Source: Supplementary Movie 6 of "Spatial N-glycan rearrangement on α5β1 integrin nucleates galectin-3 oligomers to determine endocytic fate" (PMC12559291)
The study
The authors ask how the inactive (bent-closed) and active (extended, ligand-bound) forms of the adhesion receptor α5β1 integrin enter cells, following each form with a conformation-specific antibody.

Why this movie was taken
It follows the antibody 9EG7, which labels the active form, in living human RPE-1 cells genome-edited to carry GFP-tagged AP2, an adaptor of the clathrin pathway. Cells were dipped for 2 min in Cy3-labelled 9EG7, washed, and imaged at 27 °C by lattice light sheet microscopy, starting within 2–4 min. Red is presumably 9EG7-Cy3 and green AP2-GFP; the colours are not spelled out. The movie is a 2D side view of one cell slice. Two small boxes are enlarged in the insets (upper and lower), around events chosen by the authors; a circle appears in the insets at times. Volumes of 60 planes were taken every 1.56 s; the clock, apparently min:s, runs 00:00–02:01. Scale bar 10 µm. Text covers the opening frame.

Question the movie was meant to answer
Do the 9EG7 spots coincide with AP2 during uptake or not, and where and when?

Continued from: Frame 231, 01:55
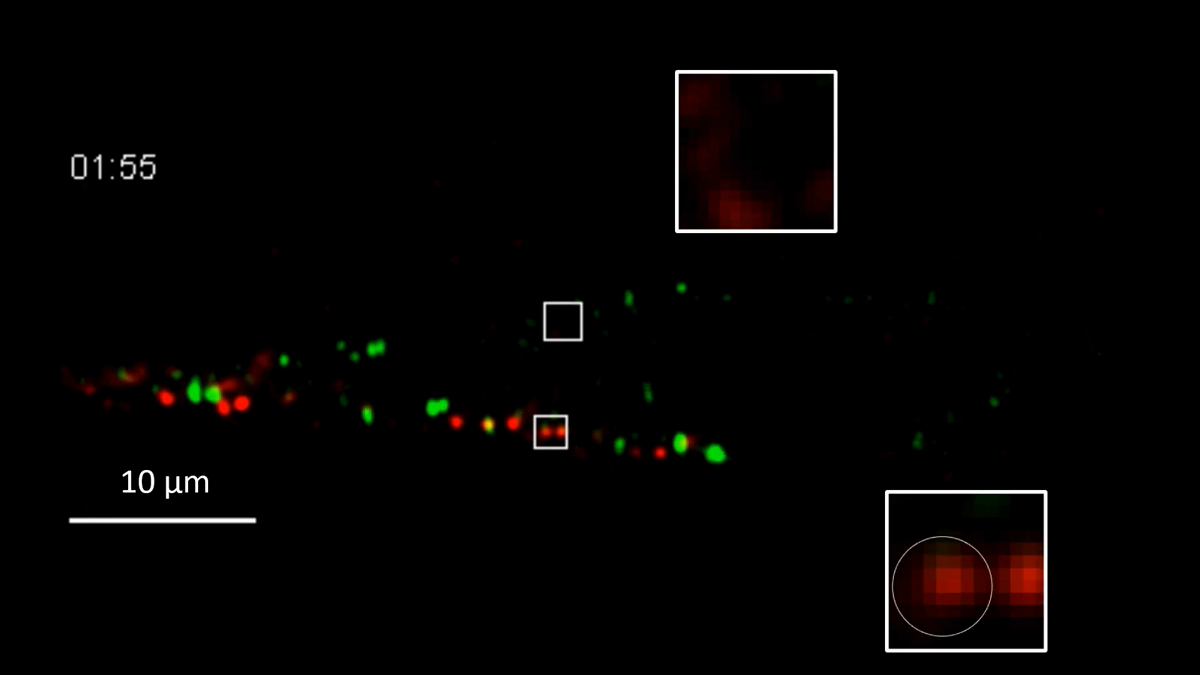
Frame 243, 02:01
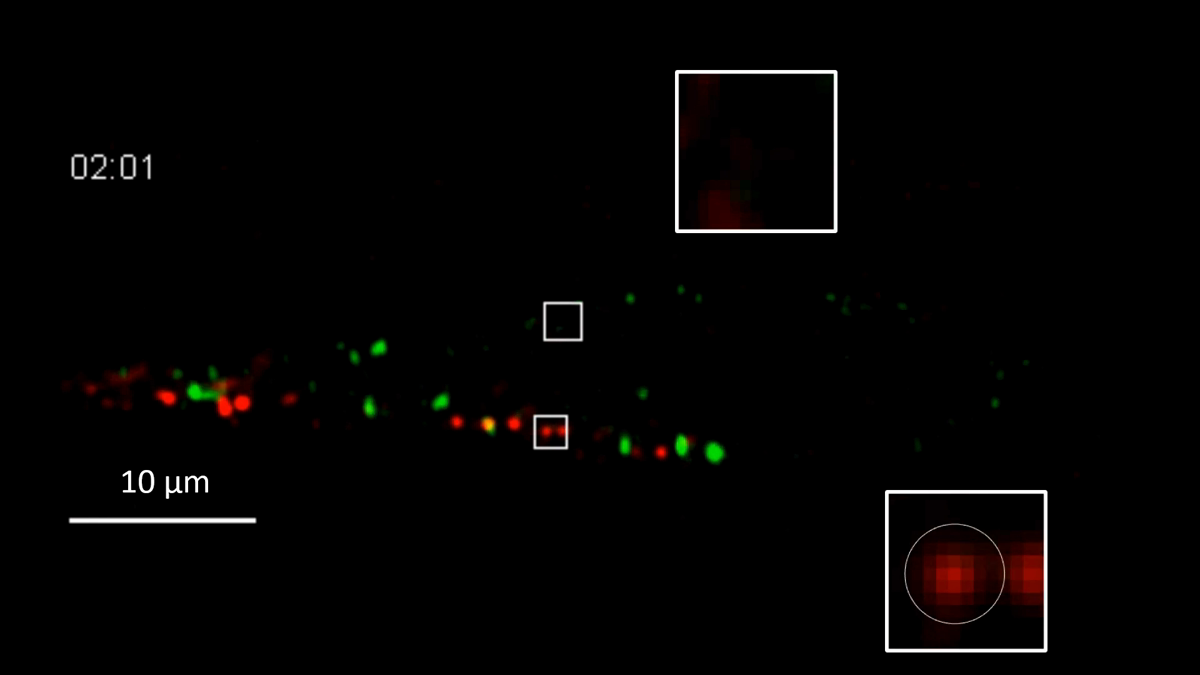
Active β1 at the lower surface stays in place after losing its second AP2 coat. AP2 on the circled 9EG7 punctum remains nearly absent for about 6 s, with only a slight trace at 01:58, so the 01:55 loss was more than a one-volume dip. 9EG7 stays bright, which still favours transient coats turning over at an integrin cluster that remains behind, though uptake of a small share cannot be excluded. The neighbouring 9EG7 punctum shows AP2 signal only at 01:57 in this stretch, too briefly to count as a coat. The second punctum in the row keeps its AP2, although that signal falls to about half around 02:00 and partly recovers at 02:01, so sudden dimming alone does not prove uncoating.

Near the upper surface, 9EG7 remains only as faint patches, still without AP2. Over these two minutes active β1 met AP2 repeatedly at the lower surface, whereas the upper punctum, lying about 0.8 µm inside the membrane line while it could be followed, gathered none that lasted. That fits an AP2-free carrier that was already internal, or clathrin-independent handling there, but neither site shows unambiguous internalisation.

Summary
Active α5β1 links matrix to the cytoskeleton and is recycled by endocytosis; AP2 marks clathrin coats at the plasma membrane. Through the two minutes, 9EG7 stays concentrated in puncta along the lower, presumably matrix-facing surface, mostly beside rather than on AP2. In the companion movie of another cell, mAb13, against the inactive form, lines the upper surface instead. The lower boxed cluster parts from a bright neighbour, the gap growing from about 0.45 to 0.95 µm by 00:23, and only then gathers AP2, faintly from about 00:29 and clearly by 00:32. Its coat strengthens at 00:48 and largely disappears by 01:18. A second, weaker AP2 rise at 01:36 dips around 01:46, peaks at 01:47 and is lost by 01:55. The integrin cluster stays bright and nearly in place, so most of it was not visibly internalised. Transient or aborted pits, uptake of a small share, or unresolved neighbouring pits could explain this. A second punctum in the row carries AP2 from about 00:45 to the end. Near the upper surface, another 9EG7 punctum moves roughly 0.7 µm sideways between 00:34 and 00:51, gathers no lasting AP2, and is last distinct around 01:43. It lies about 0.8 µm inside the line of upper AP2 spots and sinks with that line.

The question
The movie answers partly. Coincidence is clear: 9EG7 overlaps AP2 at the lower boxed cluster at 00:32–01:14 and again at 01:36–01:52, with the dip at 01:46, and at a second lower punctum from 00:45. The frames at 00:32, 01:07 and 01:39 show it, although AP2 sits about 0.15–0.25 µm to one side of the integrin for much of the first coat, more than channel misalignment probably explains. The upper punctum stays without lasting AP2, as at 00:32, 01:07 and 01:39. Whether either pattern accompanies uptake is not settled: the lower cargo stays behind, and the upper punctum may already have been internal when imaging began. The authors label the boxes as AP2-positive and AP2-negative endocytosis, but two chosen events in one slice cannot say which route is commoner.

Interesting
1. AP2 rises twice on one integrin cluster that stays behind. Matrix-held integrin might nucleate coats but resist internalisation; repeated pits at one hot spot are known in other cells (PMC2731173). I am moderately confident of the repeat, less of the cause, because AP2 never cleared fully between the rises. Tracking full volumes with dynamin2 or auxilin and a pH-sensitive cargo tag would separate scission from abortion; softening or removing the matrix tests tethering.

2. Neighbouring lower puncta differ: one loses AP2 twice, another keeps it for about 75 s, and others stay largely bare. Local cargo adaptors, such as Dab2 or Numb, or adhesion state might set this, although Dab2 was absent from β1 clusters in one CHO cell study (PMC4846324). The difference is fairly clear, the cause a guess. Many puncta could be imaged with adaptor and paxillin or talin markers, then after adaptor depletion.

3. Large lower AP2 structures lie beside bright 9EG7 with little overlap, and not all of them last. One vanishes by 00:44, the largest near the box is dismantled between about 01:13 and 01:26, and a new one grows from about 00:55, while others persist. They may be flat clathrin lattices, which in other cells harbour αvβ5 integrin and are opposed by active α5β1 (PMC10225744); that would fit the separation. My confidence is low. Staining for αvβ5 and platinum-replica electron microscopy would test this.

